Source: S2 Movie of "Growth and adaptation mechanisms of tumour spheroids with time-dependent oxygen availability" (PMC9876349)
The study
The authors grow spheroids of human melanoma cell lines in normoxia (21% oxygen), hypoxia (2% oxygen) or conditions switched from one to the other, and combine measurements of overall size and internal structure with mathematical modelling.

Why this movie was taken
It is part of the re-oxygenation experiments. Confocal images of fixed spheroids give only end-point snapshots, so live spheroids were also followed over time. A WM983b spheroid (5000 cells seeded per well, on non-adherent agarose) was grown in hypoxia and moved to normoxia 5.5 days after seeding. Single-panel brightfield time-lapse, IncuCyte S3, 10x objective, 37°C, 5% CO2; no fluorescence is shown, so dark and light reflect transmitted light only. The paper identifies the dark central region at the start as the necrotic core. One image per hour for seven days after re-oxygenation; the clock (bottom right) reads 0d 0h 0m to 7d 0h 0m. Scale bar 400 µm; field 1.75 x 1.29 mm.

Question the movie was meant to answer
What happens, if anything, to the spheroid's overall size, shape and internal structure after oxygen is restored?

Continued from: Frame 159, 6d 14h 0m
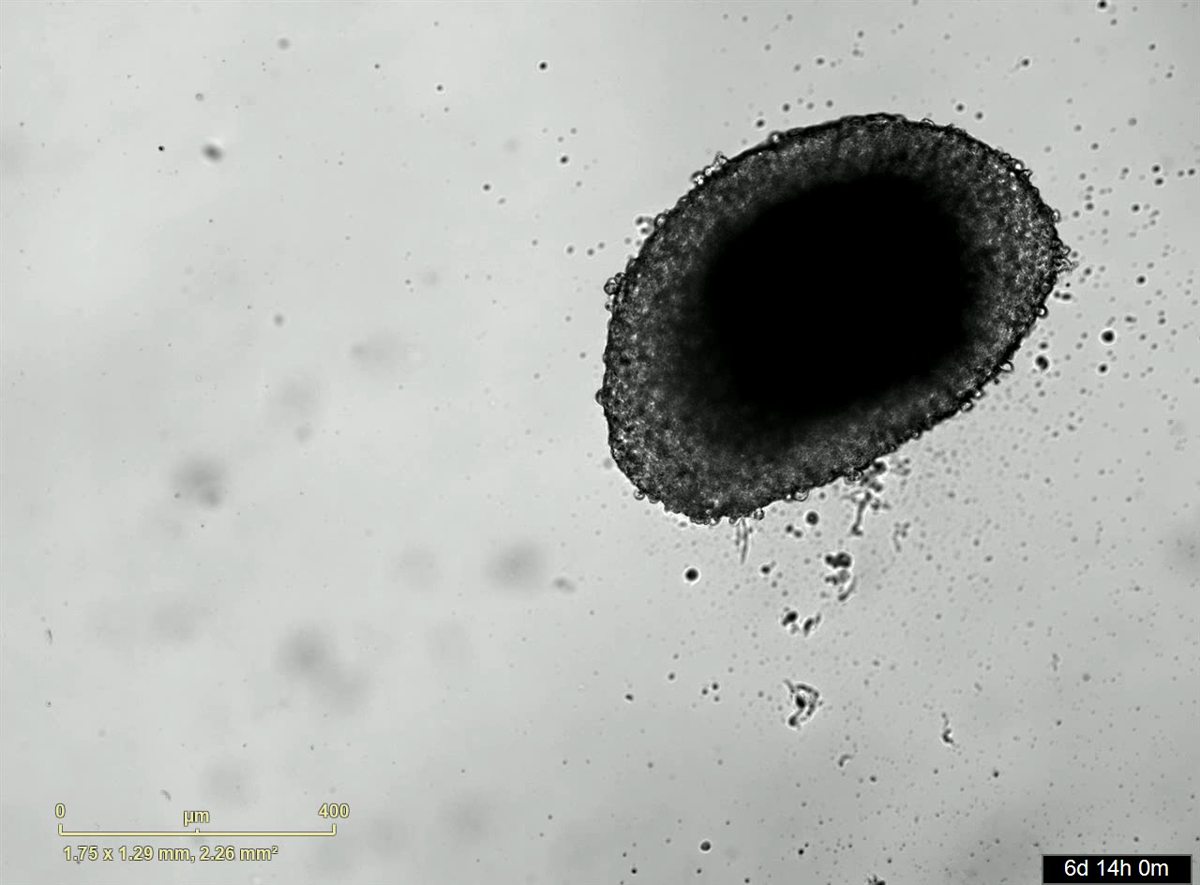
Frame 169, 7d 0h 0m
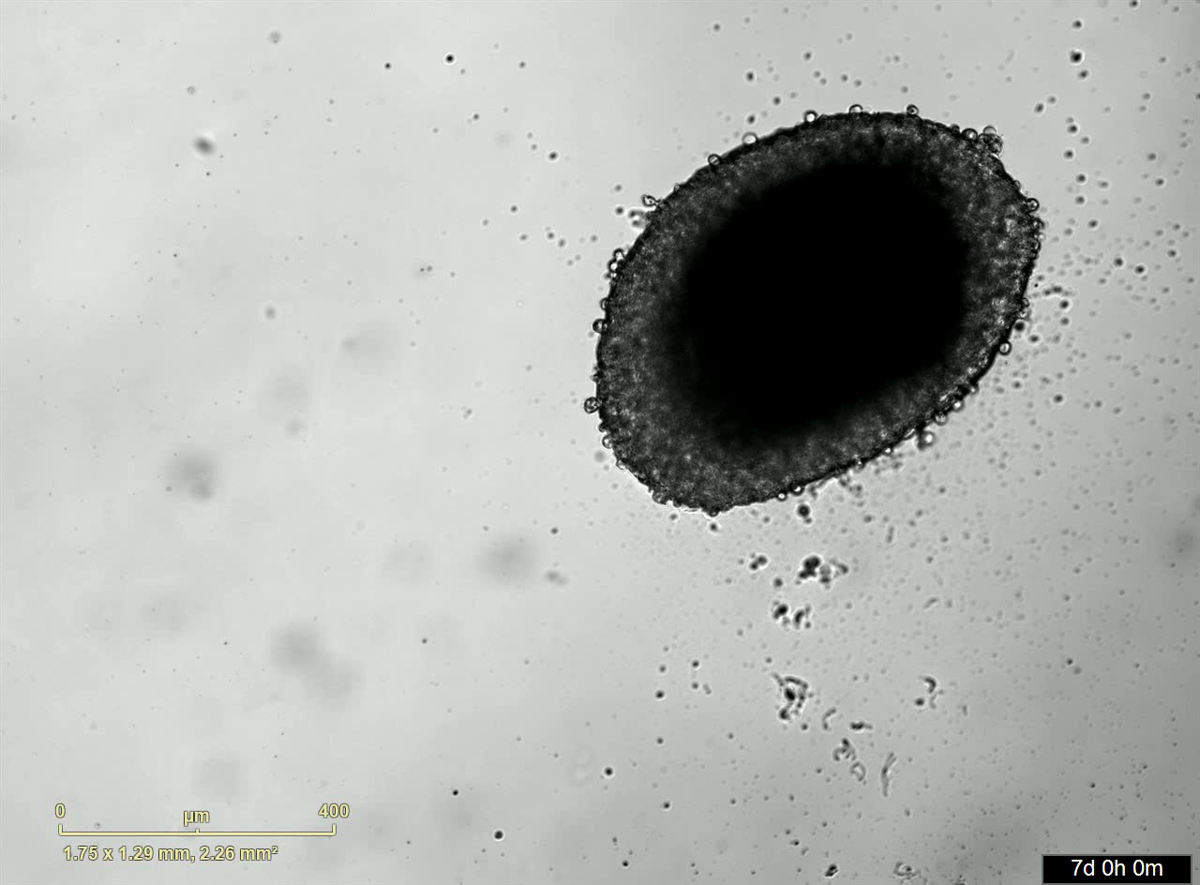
Net growth of the outline has stopped over these last ten hours: projected area is level or down by about 2%, so division and loss (or arrest) may be close to balanced. Normoxic WM983b spheroids grown for weeks also reach a limiting size, but later and somewhat larger, at a radius near 350 µm [PMC8741212]; ten hours cannot show whether this is that limit. The spheroid measures about 505 by 720 µm, and its axis hardly turns.

The opaque region widens again, to about 365 by 495 µm, leaving about 70–75 µm of lighter tissue on the flanks and 100–130 µm at the ends. It expands by about 12% in a steady view while the outline does not, which makes a changed viewing angle less likely and renewed necrosis more plausible. A cell cluster on one shoulder persists from the first two hours, and other rounded cells bulge from a closed surface.

Over seven days of restored oxygen, the cell mass raised its projected area about 2.3-fold and became elongated. The dark region first narrowed and moved off-centre, then merged with a new dark zone at the spheroid's centre and enlarged; no release of the old core was seen.

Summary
A melanoma spheroid lives by diffusion: surface cells consume oxygen and nutrients first, so deep cells arrest or die. At 0d this hypoxia-grown spheroid was about 360 by 425 µm, with a light-passing rim 60–85 µm thick around the dark region the paper identifies as necrotic core, about 250 µm wide. Its outline stayed level for some 8 hours of restored oxygen, then grew steadily, probably because division outpaced loss: about 13% more projected area by 1d 3h, fastest around 3–4d, slower after 4d 12h and level over the last ten hours. The dark core meanwhile narrowed to about 170 by 215 µm and moved steadily off-centre, lying under only 35–50 µm of tissue at 2d 21h. From about 2d 15h a second dark zone formed at the spheroid's centre; by 4d it had merged with the old core, while new tissue covered the core's outer side. The merged region kept enlarging, faster than the outline. At 7d the spheroid measured about 505 by 720 µm, 2.3 times its initial projected area, with a dark region of about 365 by 495 µm. Its cells stayed joined while the unattached mass rocked and rolled.

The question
After re-oxygenation the spheroid grows, lengthens and changes its internal layering. Size is answered clearly: compare 0d, 1d 3h, 2d 21h, 4d 12h and 7d. Shape is answered fairly well, since elongation persists from 4d to 7d through repeated turning, although rolling alters the outline. Internal structure is answered partly. The core moves toward the edge (0d to 2d 21h), then a new central dark zone appears beside it and joins it (2d 21h to 4d 1h), and a large, more central region remains (5d 6h to 7d). This fits new necrosis as the spheroid outgrew its supply; normoxic WM983b spheroids first develop necrosis at a radius near 150 µm (PMC8741212), which this one exceeded. Greater tissue depth would also darken the centre, and brightfield cannot identify dead cells. The old core's final fate is hidden in the merged region. No core material is seen leaving, whereas in the companion movie of the same line (switched at 2.5 days) the core bulges out as a single body within two days.

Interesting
1. The old core reached within about 35–50 µm of the surface by 2d 21h but did not come out; new tissue then covered it. The outward shift is fairly certain, since it rose smoothly through half a turn of the body; its cause is not. A longer time in hypoxia may have left a core too large, or a spheroid too big, to expel it. Labelling dead cells before re-oxygenation, and following them by light-sheet after different times in hypoxia, would test this.

2. The lighter rim ended at 70–75 µm on the flanks and 100–130 µm at the ends, close to its initial thickness despite far more external oxygen. Nutrients or waste might limit it by then: in EMT6 spheroids low glucose thins the viable rim, and the centre can die despite sufficient oxygen and glucose (PMC2001348). Confidence is low, because brightfield darkness also reflects depth. Oxygen microsensors, varied glucose, and sections stained for hypoxia, cycling and death would test this.

3. A slightly oval spheroid became elongated, about 1.4–1.5 times longer than wide, growing almost only in length from 4d to 5d 16h. The off-centre core may have biased where cells multiplied. The elongation is moderately certain, the link speculative. Three-dimensional imaging of FUCCI-labelled replicates, with continuous normoxia controls, could relate local cycling to core position.

